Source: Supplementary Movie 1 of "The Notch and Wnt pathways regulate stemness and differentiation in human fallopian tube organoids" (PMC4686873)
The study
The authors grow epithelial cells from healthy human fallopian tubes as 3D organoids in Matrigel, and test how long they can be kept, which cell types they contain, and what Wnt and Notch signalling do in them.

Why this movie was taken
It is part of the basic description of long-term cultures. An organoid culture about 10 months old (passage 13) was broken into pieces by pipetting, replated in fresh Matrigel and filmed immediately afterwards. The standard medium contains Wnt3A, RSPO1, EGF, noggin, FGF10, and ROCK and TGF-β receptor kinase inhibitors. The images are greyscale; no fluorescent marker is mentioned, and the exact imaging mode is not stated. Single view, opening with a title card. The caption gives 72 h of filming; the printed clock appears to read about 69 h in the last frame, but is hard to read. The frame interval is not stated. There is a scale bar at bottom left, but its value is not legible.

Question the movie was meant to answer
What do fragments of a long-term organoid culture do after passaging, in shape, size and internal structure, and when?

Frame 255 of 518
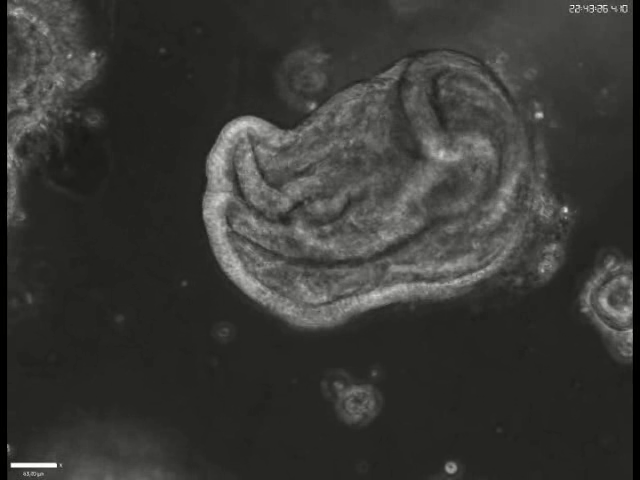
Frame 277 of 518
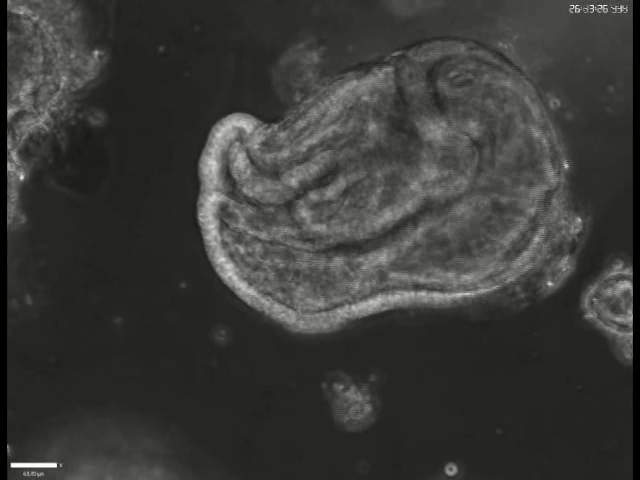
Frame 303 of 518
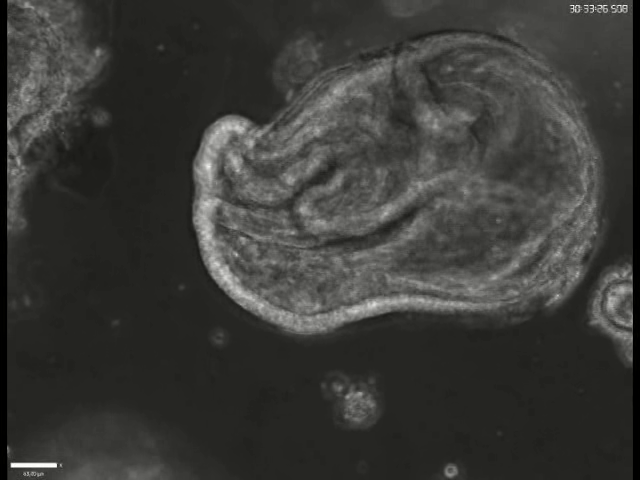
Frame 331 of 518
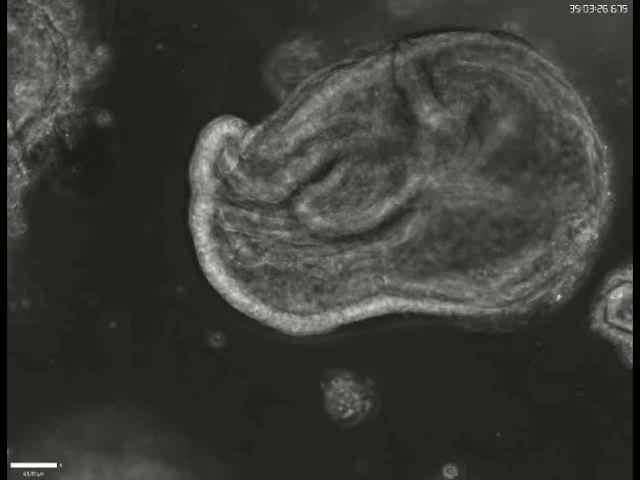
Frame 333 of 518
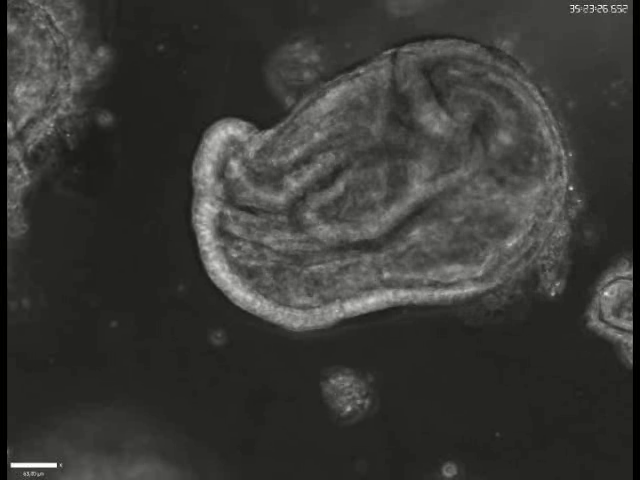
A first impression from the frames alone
Thick internal folds survive repeated inflation instead of unfolding. The dividing cleft and the central band remain thick and well defined to 69 h, after three deflations and the greatest inflation, although other creases near the thinner end flatten. Folds that were simply slack should be spent as the sac swells. A stable infolding with its own basal support, a tether, or fold growth would persist. The tube's mucosa is strongly folded, so intrinsic folding without stroma would be notable.

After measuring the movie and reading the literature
Inner folds of a tube organoid survive collapses
In one regrowing human fallopian tube organoid the thick inner folds could still be followed after three of three sudden collapses, while the thin end of the wall stretched more than the folded parts each time, so lasting folds need not mean specially stabilised folds.

What cannot be decided comes first. Whether these are true infoldings with their own support, and why they last, needs 3D membrane imaging, imposed inflation and EdU. None is available for this single-plane movie, and neither other movie can stand in.

What is seen holds. In the one organoid filmed, a curved band and a dark cleft at the upper wall can be followed through 3 of 3 deflations, from about 22.5 h to 69 h. The deflations are real and lie away from the two recording gaps: the far edge withdraws 37, at least 8 and at least 26 px. The band keeps a width of 11-20 px from frame 265. The cleft is less constant: its contrast sinks to about 0.2 around the third deflation and then recovers, and one of its lines moves 11 px there. The fold layout first appears across a recording gap, so its origin is unseen.

The first reader assumed that swelling loads the folds equally. It does not. The thin end changed area most in 7 of 7 intervals, although two of those seven thin-end values are poorly measured. The left folded zone expanded by only 0.05-0.14 per inflation. This makes persistence less surprising without any tether, basal support or fold growth. It is not the full answer. The central fold expanded by 0.16-0.21 in 2 of 4 inflations, about half the thin-end figure, and stayed. The left zone, stretched least, is where crease contrast falls (17.3 to 13.0). I give unequal stretch 50% as the main reason and intrinsic stability about 40%, the two being compatible. Overlapping lobes at different depths remain possible (30%); a notch in the outer wall and confocal sections of other organoids speak for infolding.

A tightening of the cleft with swelling was seen to reverse in only 1 of 3 deflations, so it is a lead and no more.

The paper already reports stroma-free folding as a hallmark of mature cultures, shows it in Fig. 1c and Supplementary Fig. 2b, and describes this movie as fold invagination with pulse-like growth. It does not follow folds through the pulses in the parts I read; Figs 4 and 6 and the panels of Supplementary Fig. 1 were not opened. Repeated collapse is known in pancreas organoids (PMC7903752), and the nearest result is that budded intestinal crypts resist inflation (PMC11999871). What remains is one descriptive example in a new tissue, with inward folds.

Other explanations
1. Intrinsically stable folds (set curvature, own basal support or fold growth): about 40%, alone or with unequal stretch. For: central fold kept while stretched 0.16-0.21 in 2 of 4 inflations. Against: no molecular or 3D test; cleft contrast dropped to 0.17-0.22 around 447-463 before recovering.
2. Superposed walls of lobes at different depths: about 30%. For: one focal plane; Y-shaped dark line from about 445; cleft line moving 11 px at the third deflation. Against: cleft continuous with a notch in the outer wall at 254-359.
3. Slack folds that more swelling would flatten: about 20%. For: left zone score falls; thin-end creases fade. Against: central band does not fade by 69 h.
4. Tether at the upper wall: about 10%. For: cleft fixed within 1 px in 2 of 3 deflations. Against: one cleft line moved 11 px in the third; no strand seen.
5. Focus, splice or display artefact: under 5% for persistence; may contribute to contrast changes at 254 and 360.
These overlap and do not sum to one.

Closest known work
Nearest opened: PMC11999871 (passages): budded intestinal crypts keep their shape under lumen inflation and depend on volume history. Same: a curved region keeps its shape while the sac swells. Differs: outward buds, imposed inflation, mechanism tested. Left as new: one descriptive example with inward folds in fallopian epithelium.
PMC4686873 (opened, source): same movie, stroma-free folds, pulse-like growth; no fold follow-up.
PMC7903752 (opened, passages): pancreas/cholangiocarcinoma organoids inflate, rupture and collapse repeatedly; no fold follow-up in the passages read.
PMC5587694 (opened, passages): iPSC fallopian organoids with convoluted lumen; no inflation test in the passages read.
PMC10508696 (opened, passages): folds in mouse oviduct; not on this question.
PMC7393134 and PMC12807866 (abstracts only): stroma-free models of invaginated shells; lumen shape set by pressure and proliferation.

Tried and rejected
Thresholded area: mask leaks and the organoid leaves the field. Dense optical flow: failed on large steps. First strain run: no output; repeated lighter. Gap at y=116 and 120: jumps between lines around 331-345. Ridge score: background as high as the central fold. Bottom rim thickness: 15-18 px at most sampled frames from 265, 20-22 at 500-517; not informative. Eight literature searches beyond the source: no direct match; titles and abstracts of open papers only.
Changed on recheck: 'hardly stretched' and 'neither fades' were too strong for the central fold and the cleft; the second edge retreat is also a lower bound; probability of unequal stretch lowered from 70% to 50%; verdict on the interpretation changed to cannot tell.

